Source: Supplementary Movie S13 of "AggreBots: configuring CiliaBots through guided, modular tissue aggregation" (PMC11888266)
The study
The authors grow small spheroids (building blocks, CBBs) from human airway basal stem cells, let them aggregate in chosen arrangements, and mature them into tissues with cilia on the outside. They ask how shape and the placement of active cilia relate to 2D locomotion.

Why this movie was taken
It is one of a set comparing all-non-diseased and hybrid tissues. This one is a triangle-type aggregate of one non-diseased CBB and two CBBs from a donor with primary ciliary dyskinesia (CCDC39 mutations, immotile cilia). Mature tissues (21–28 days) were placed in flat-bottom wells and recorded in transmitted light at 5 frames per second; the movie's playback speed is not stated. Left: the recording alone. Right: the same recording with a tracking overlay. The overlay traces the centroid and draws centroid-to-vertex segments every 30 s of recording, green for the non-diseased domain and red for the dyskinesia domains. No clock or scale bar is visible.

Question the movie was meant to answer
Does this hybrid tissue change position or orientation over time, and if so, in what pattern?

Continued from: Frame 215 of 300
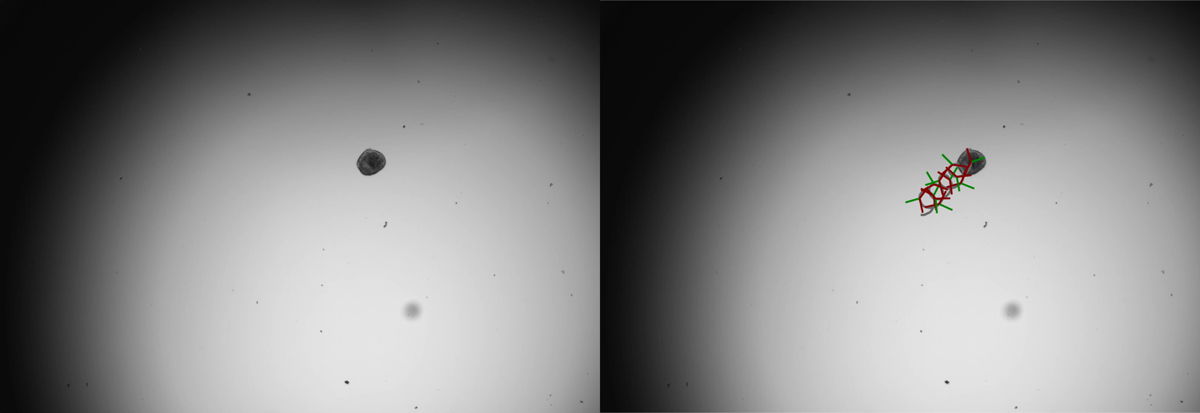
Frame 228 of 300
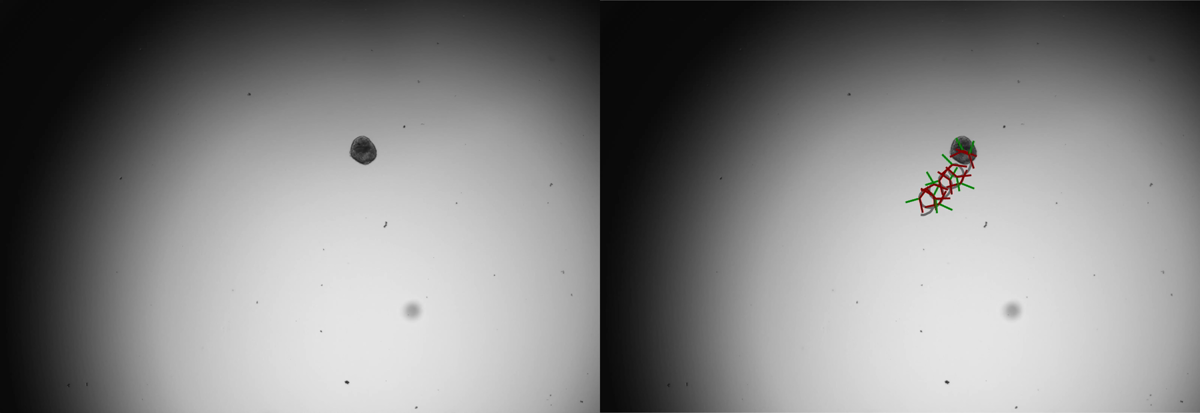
The tissue's cilia are carrying it through the middle of a fifth turn and out of its fast outward run, with travel easing once again while turning holds. The fused body follows an arc of slightly over half its width and rotates roughly 95° counterclockwise without pause. Its heading bends left by nearly 90°, from partly outward to starting back, and the non-diseased domain stays on the right, outer side.

Travel per frame falls by about two-fifths during the arc, much as it did at similar headings one turn earlier. Repetition at the same phase strengthens the case for a weak bias fixed in the dish, such as a gentle flow or slight tilt, acting on an otherwise steady body-fixed thrust. Chance fluctuations in beating would have to keep time with the rotation. The orbit therefore advances as linked loops, now well beyond the first, rather than circling in place.

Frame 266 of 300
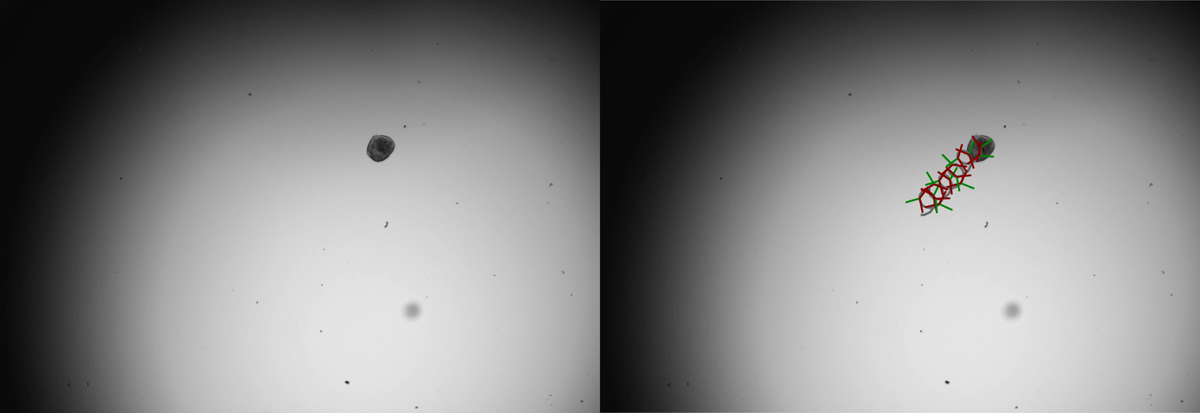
The tissue's cilia drive it through the rest of its fifth turn and about a third of a sixth, and the slow-return, fast-outward pattern repeats. The fused body rotates roughly 280° counterclockwise along a path about 1.6 body widths long, yet ends only about 0.6 of a width away, farther from the first loop. Travel is slowest as it heads back toward its old track, then roughly doubles on the outward run, while rotation stays near 7° per frame.

The fused body now lies about three widths from its start, having stepped 0.4–0.6 of a width in much the same direction on every turn. In this turn, the fast–slow difference is nearer three times the mean drift speed than the twofold expected if a constant drift simply adds to steady body-fixed thrust. Constant drift therefore explains most of the pattern, and some heading-linked change in ciliary push or floor contact probably adds to it. A gentle flow or slight floor tilt remains the likeliest cause of the drift, though neither is visible. Sustained turning indicates that ciliary torque has not faded.

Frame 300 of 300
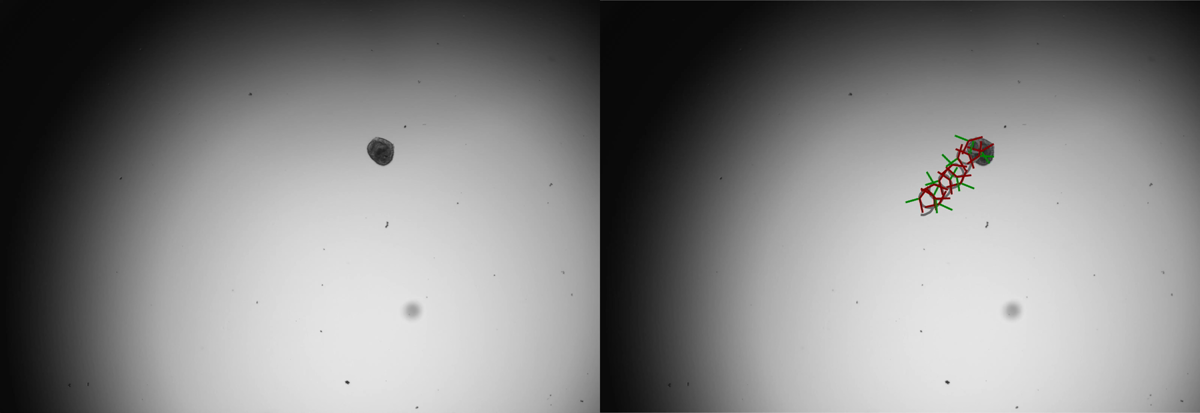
The tissue's cilia carry it to the end of its sixth turn, and the slow-return, faster-outward pattern holds. The fused body turns roughly 265–270° counterclockwise, and its heading swings by a similar angle. It follows an arc about 1.3 body widths long but ends only about 0.1 of a width from where this interval began. Travel per frame drops by about two-fifths as the tissue heads back toward its old track, then recovers as it swings outward again; rotation is slightly faster than before, near 8° per frame.

The whole recording answers the question: this hybrid changes both position and orientation, circling persistently in tight counterclockwise loops that advance about three widths overall, roughly half a width per turn. Off-centre thrust from the non-diseased domain remains the likeliest source of turning, with the dyskinesia domains adding drag, though beating itself is unresolved. The advance probably reflects a weak flow or floor tilt, because steady thrust turning with the body would close each loop.

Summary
This tissue is a single mechanically coupled body of three fused airway spheroids, probably driven by cilia on its non-diseased third. The two CCDC39 domains, whose cilia are reported immotile, probably act as drag-producing load. The movie has no clock, but the overlay gains a new set of segments every 20 frames; as these mark 30 s of recording, each frame spans about 1.5 s and the whole movie about 7.5 min.

From the first interval (frames 1–10) the tissue travelled and rotated together, always counterclockwise, with the non-diseased domain about 65° to the right of its heading, on the outer side of the curve. It finished its first revolution near frame 54 and its sixth near frame 298, turning about 7.3° per frame (one turn in roughly 74 s) without reversal. Off-centre thrust fixed to the body explains this coupling. No loop closed: every turn, including the first, ended 0.4–0.6 of a width further on, in nearly the same direction, adding up to about three body widths. Travel was repeatedly slowest when heading back against the drift and fastest when heading along it. Propulsion did not decline: travel per turn was steady, and turning rose from about 6.8 to 7.9° per frame.

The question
Yes, the tissue changes both position and orientation, in a pattern of tight counterclockwise loops, each under one body width across, whose centre drifts persistently. The movie answers this clearly. Frames 1–54 show the first loop and its failure to close, and frames 103, 153, 202, 252 and 298 end its successors, each displaced in roughly the same direction, with the overlay recording a chain of linked loops. Floor debris creeps by at most about 0.2 of a width, so stage movement cannot explain the advance.

It answers only partly why. Cilia are unresolved, so the link between the non-diseased domain and thrust is inferred from position. The study's companion movies support it: a dyskinesia-only spheroid (Movie S6) stays put, while an all-non-diseased three-spheroid tissue (Movie S12) travels about twice as many of its own widths per overlay interval, round a loop several widths across. These are single examples, and one tissue cannot establish how this arrangement typically behaves.

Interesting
1. The non-diseased domain rides on the outer front flank instead of leading or trailing. Its cilia may share a beat direction along the surface. Confidence is high for the position, moderate for the cause. High-speed imaging and tracer beads could map the flow, and basal-foot orientation could show cilia polarity.

2. Travel varies with heading while rotation stays nearly steady. A constant drift, about a quarter of the body-fixed swimming speed, accounts for most of the speed variation. Confidence in the pattern is high, in its cause low. Two distant specks, blurred at first, move crosswise to slightly against the drift, then sharpen and stop by about frame 177, so they were probably suspended and settling to the floor. They show fluid moving there early on, but not in the tissue's direction, which weakens a uniform flow and leaves local circulation or floor tilt. The fast–slow contrast is also somewhat larger than constant drift gives. Rotating the dish, levelling it and tracking beads would help.

3. Turning keeps one handedness throughout, suggesting a stable thrust layout. Confidence is high for this tissue, low for any intrinsic chirality. Flipping the tissue should reverse its turning if the layout is fixed; replicates would test any bias.

